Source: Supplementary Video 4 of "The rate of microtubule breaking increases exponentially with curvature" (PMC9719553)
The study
The authors use a cell-free gliding assay, in which surface-bound motor proteins propel microtubules across glass, to study the mechanics of single microtubules. They follow many filaments over time and measure their local curvature in 0.5 µm segments.

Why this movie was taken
It is the recording of experiment 4 of four repeats under the same conditions. Rhodamine-labelled microtubules (shown orange), stabilized with paclitaxel, lie on casein-coated glass carrying full-length Drosophila kinesin-1 (about 500 motors per µm²) with 1 mM ATP, at about 24 °C. The kinesin is not labelled and cannot be seen. No microtubule-severing enzymes are present. Single panel, epifluorescence, 100x oil objective, one fixed field of 133 x 133 µm. Images were acquired every 2 s (0.2 s exposure) for 30 min; playback is 50x real time. The file has 181 frames, so it is probably subsampled to about one frame per 10 s, but this is not stated. No clock or scale bar is visible in the frames shown.

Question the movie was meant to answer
How do the microtubules move over the surface, and what happens to their shape and integrity over time?

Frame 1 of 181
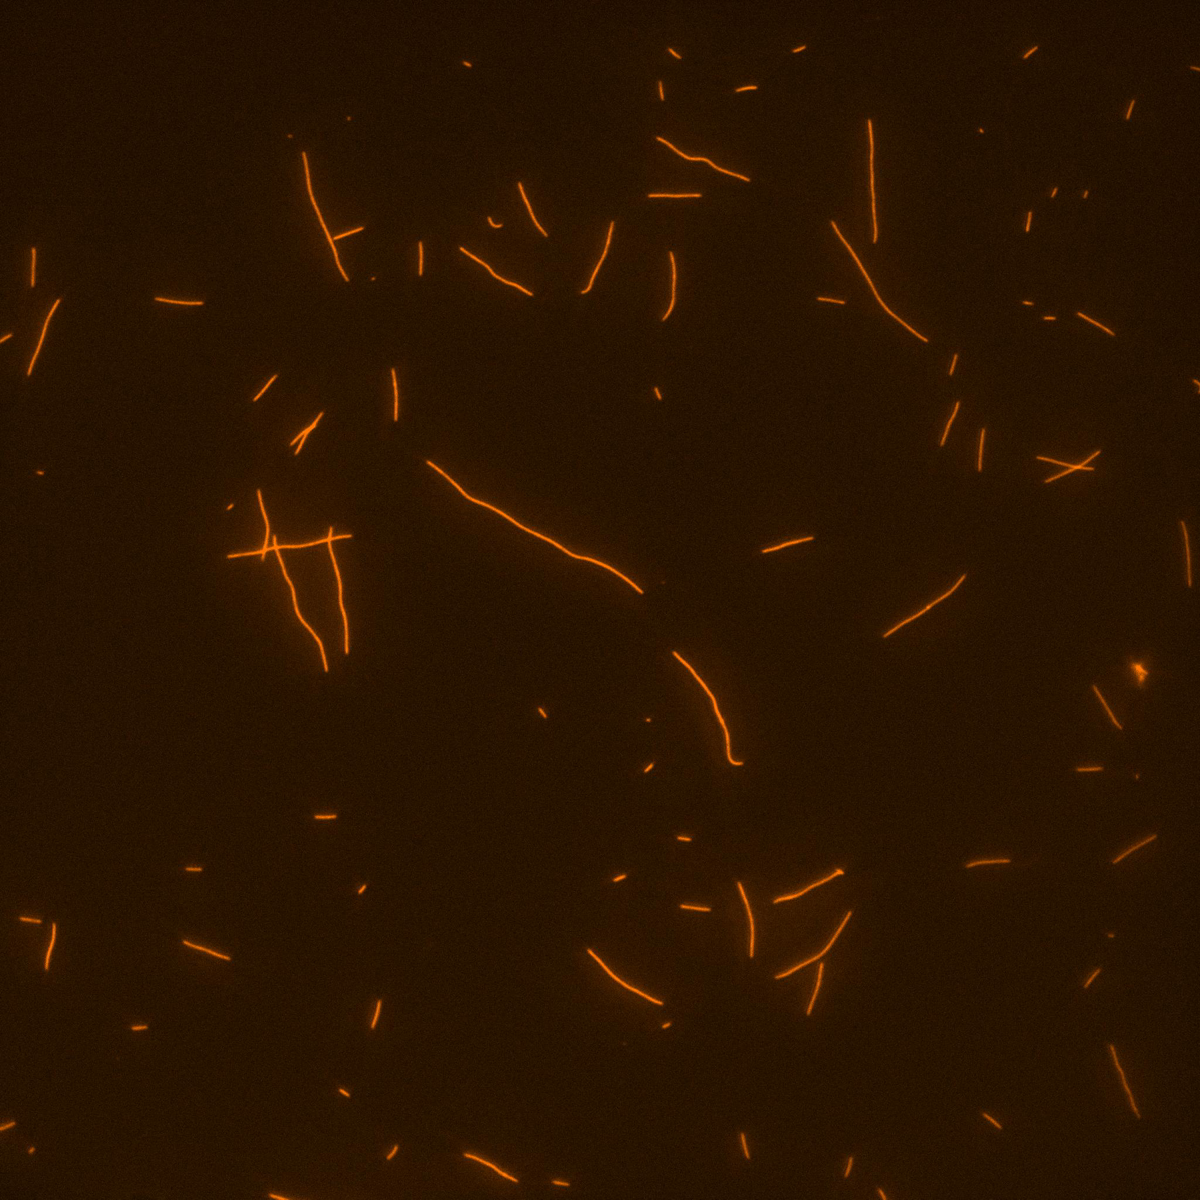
This is a minimal transport system turned upside down: kinesin-1 is fixed to the glass by its tail, and its two heads, burning ATP, step toward a microtubule's plus end, so the filament is driven across the surface with its minus end leading. At about 500 motors per µm², many unseen kinesins should hold each filament at once, probably tens of nanometres apart. The casein helps keep the motors functional on the glass. Paclitaxel stabilizes the tubulin lattice against rapid disassembly, and no severing enzyme is present, so the experiment can ask whether motor forces and bending alone alter the filaments.

At the start, the population is sparse and varied in length, from specks of a micron or so to one filament of nearly 30 µm. Most microtubules are straight or gently wavy, as expected of stiff tubes held at many points; thermal bending alone would barely curve them over these lengths. A few are sharply bent: one long filament ends in a tight hook and a short one is curled, perhaps because a tip was deflected or caught on a defective motor. Several filaments cross, evidently without blocking each other outright. A single frame cannot reveal motion or polarity, and the short pieces may simply come from preparation.

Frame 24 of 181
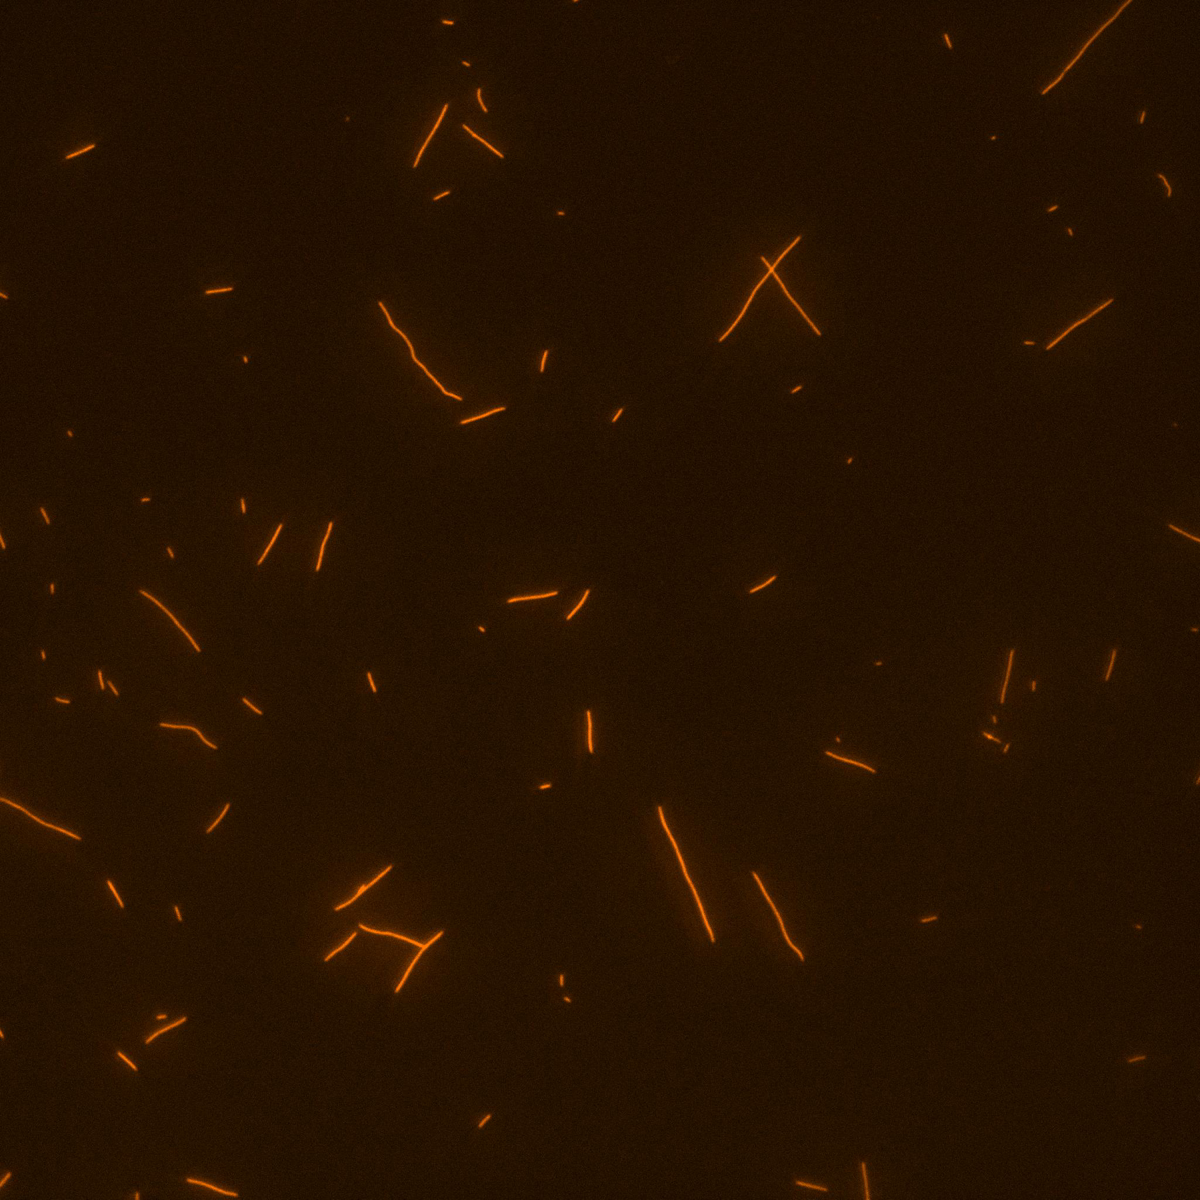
The kinesin carpet is active: nearly every microtubule has moved to a new place, and the starting long filaments can no longer be recognised. In other gliding assays, saturating ATP drives kinesin-1 at about 0.5 to 1 µm/s, so filaments here could travel about a field width in these four minutes. Incoming filaments probably replace those leaving, so the scarcity of very long ones now does not show breakage.

Breakage nevertheless seems to begin early, where a gliding filament is caught by its end. A 3 µm microtubule at the left is held and bent for one sample while a long one passes it; 10 s later a 0.8 µm stub sits stuck at the held end and a piece of about 2 µm lies free nearby. A 4.6 µm filament right of centre hooks sharply for two samples, then about 4 µm glides off and a speck stays at the anchored end. Length and rhodamine signal roughly add up, so the motors probably pulled the lattice apart near the anchor. Other stuck specks glide in ready-made.

Bending alone is often reversible. A filament of about 11 µm in the right half, folded into a tight zigzag, straightens within 20 s and glides off at full length, probably because its slowed front regained traction.

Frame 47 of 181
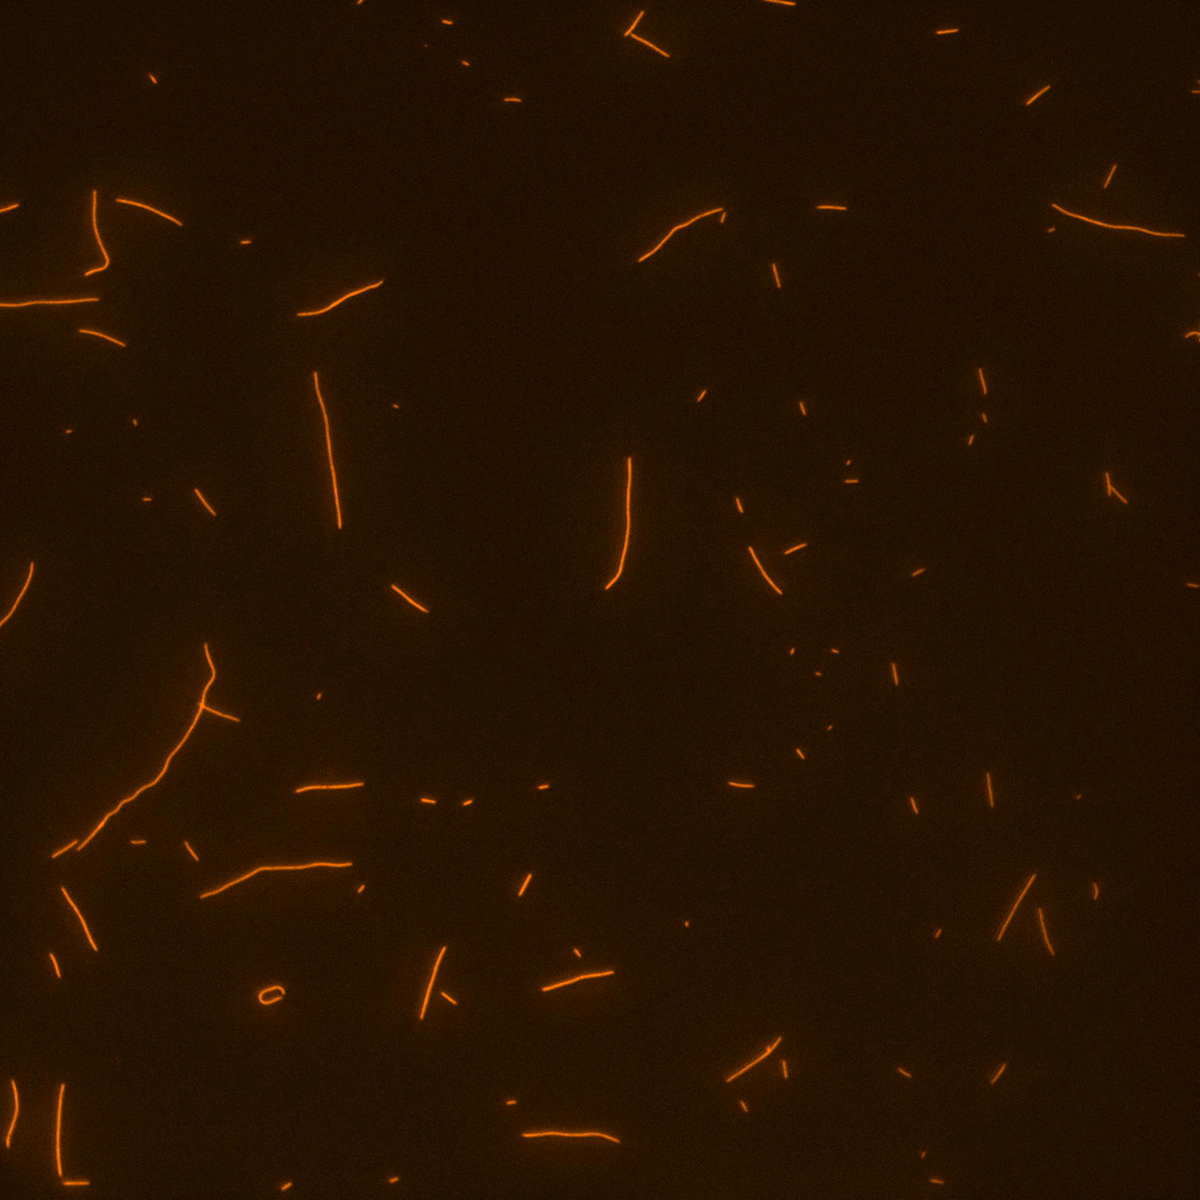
Kinesins keep the filaments gliding at a steady pace, and one filament can now be followed. A wavy microtubule of about 29 µm enters at the upper left edge and travels lengthwise down that side, covering roughly 30 µm per 40 s. That is about 0.75 µm/s if frames are 10 s apart, within the usual kinesin-1 range. It keeps its length while its waves change, so bending and integrity are separable here: this lattice survives repeated curvature without visible severing. The waves probably form where motors behind push faster than those ahead allow.

Some filaments bend far more sharply. At the lower left, one of about 7 µm closes into a teardrop loop roughly 3 µm across, then is straight again 10 s later with the same length and signal, so its lattice bent without breaking. In the current frame another small filament, about 6.5 µm long when straight, is closed into a loop 2–3 µm across, perhaps after its leading tip snagged or bent.

Several micron-sized specks have kept their positions throughout, strengthening the view that they are stuck. No break can be identified in this interval.

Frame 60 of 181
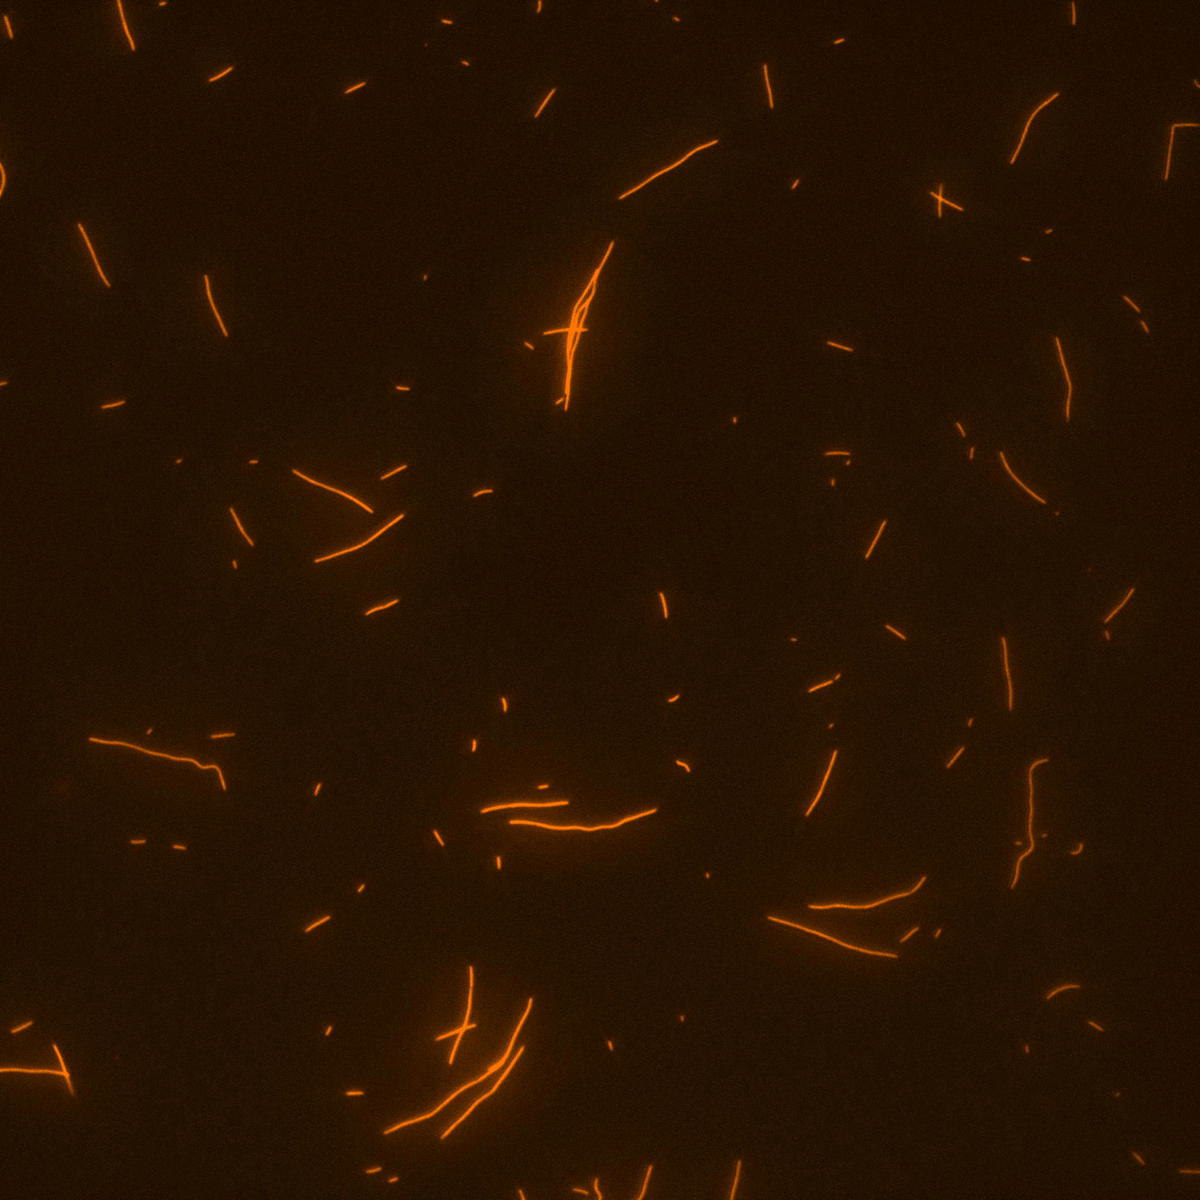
Kinesins drive one lattice through a reversible coil and probably break another. The roughly 17 µm microtubule that was gliding below the left-centre crumples behind a hooked leading tip, then coils into a loop about 3 µm wide with its front pointing a new way. It can be followed in every sample: the loop opens within about 20 s and the filament runs smoothly along the new heading at 17.5 µm. The tip probably snagged, motors behind kept pushing, and the front regained traction.

The small closed loop noted earlier, a filament of about 6.5 µm, opens into a hook with a short stub at one end. Ten seconds later a filament of about 5 µm is gliding off, and a 1 µm speck, absent before the hook reached it, remains stuck where the stub was. The speck holds roughly a sixth of the original signal, about the missing length, so the caught end was most simply torn off; a piece landing there from solution is the alternative.

Near the upper centre, several overlapping filaments now form a bundle-like group. They moved about 16 µm together in 20 s, so they probably share polarity; nothing here shows that they are crosslinked.

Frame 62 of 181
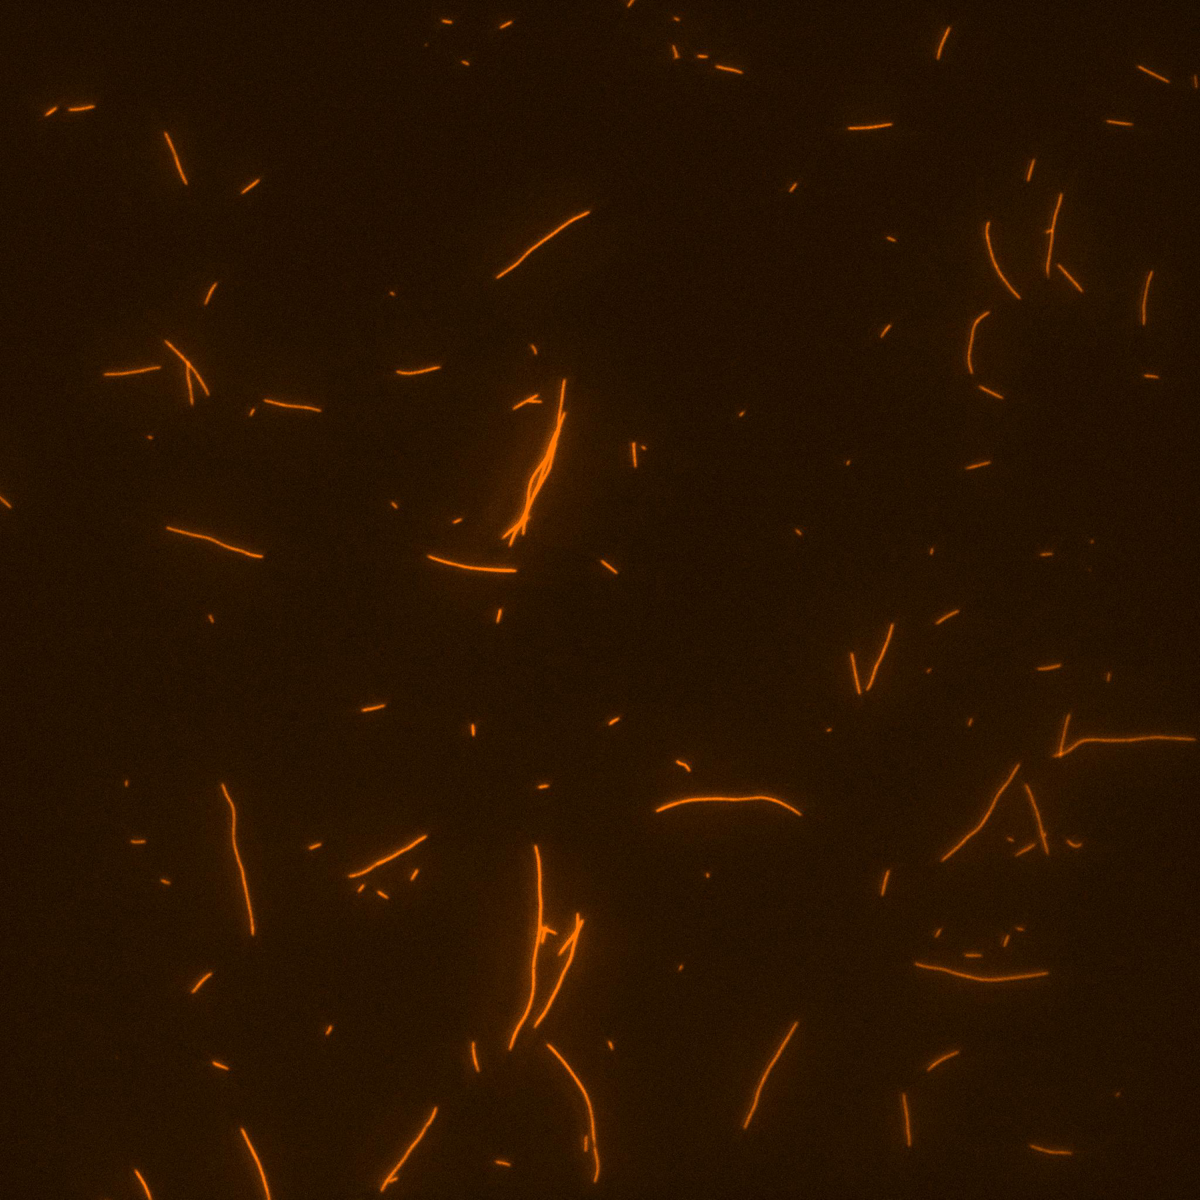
The kinesin carpet turns filaments by redirecting their leading tips, and the rest of each lattice is then driven around the same bend. At the left, a roughly 17 µm microtubule with a kinked front swings from crosswise to downward travel, passing through a smooth curve with a briefly hooked tip. It is nearly straight 20 s later at about the same length. The tip is the part least held by motors, so thermal motion or a local obstacle can probably steer it. A filament of about 15 µm at the right turns similarly; the V at its rear is a separate short microtubule crossing it.

At the upper right edge, an apparent right-angle filament is two microtubules touching. The longer one was already separate and about 6 µm long just before contact, and afterwards it glides down at 0.8 µm/s without shortening. The other, under 3 µm and entering across the edge, moves leftward at half that speed. No break occurred at this corner.

The upper bundle still travels together, though its leading tips are splayed.

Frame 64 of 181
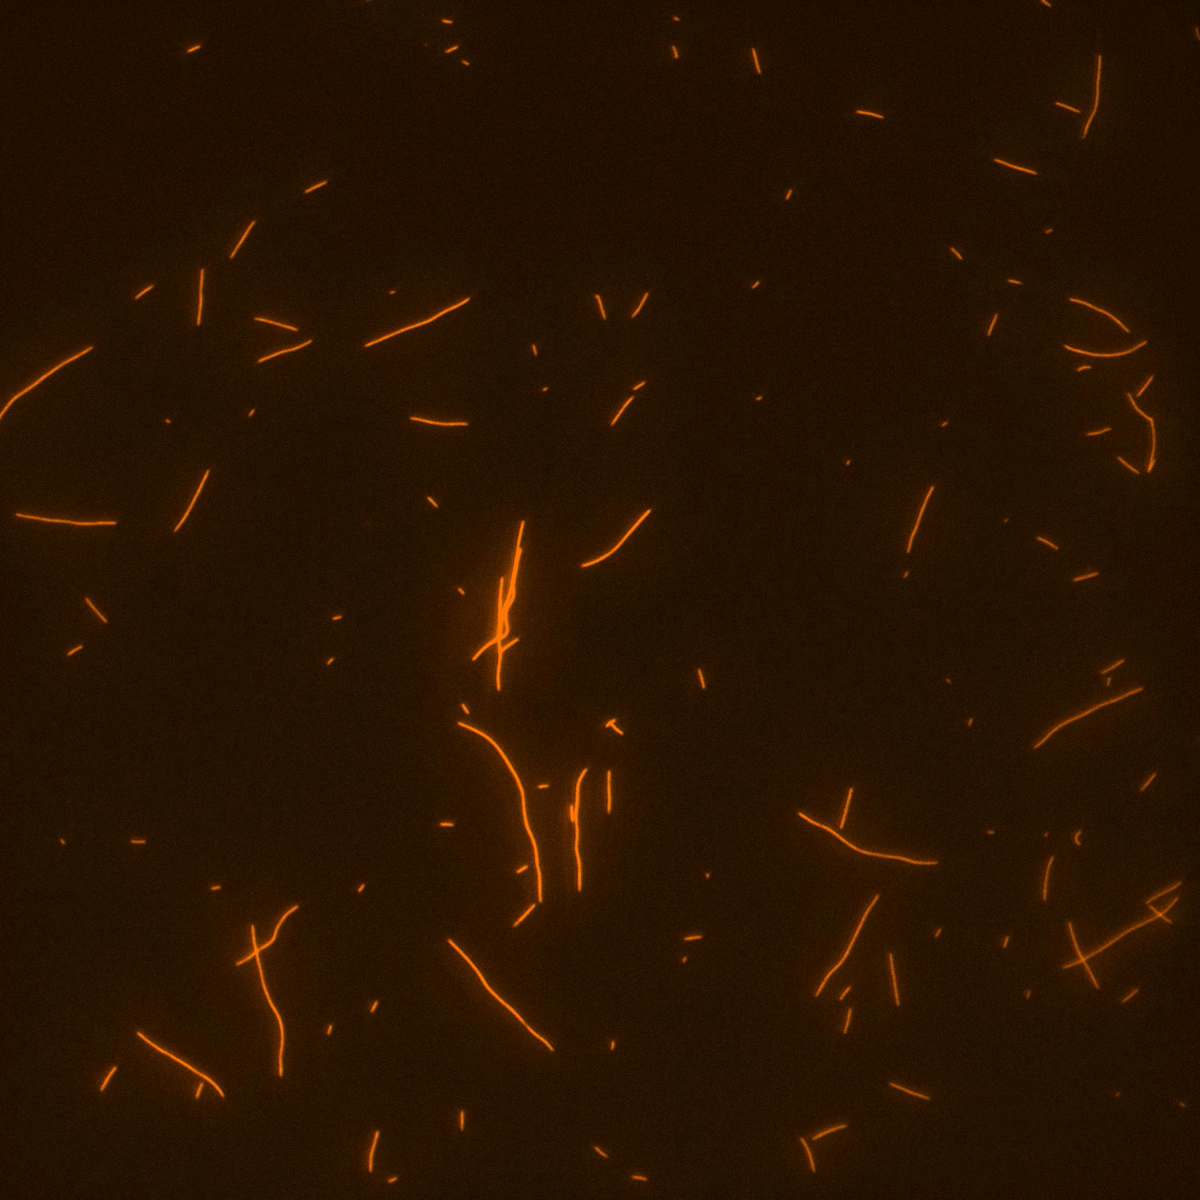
Each microtubule's motor-guided leading end sets the path, and the motors drive the rest along nearly the same track. The roughly 23 µm filament below the centre veers at its front, and its body passes through points the tip occupied 10 and 20 s earlier, at about 0.8 µm/s with no clear loss of length. This supports tip steering.

Crossing filaments also stay whole. A 10 µm microtubule cuts across the path of the upper bundle, overlaps it, and emerges at about the same length while turning. Its many kinesins probably let it ride over or under the others. The bundle keeps its heading and speed, but its tips now diverge more, which argues against firm crosslinking.

A sharply bent filament near the right edge is probably two microtubules meeting end to end, as pieces of about 4 and 6 µm can be traced back separately. Like the right-angle pair before it, this is chance contact; no severing is identifiable here.

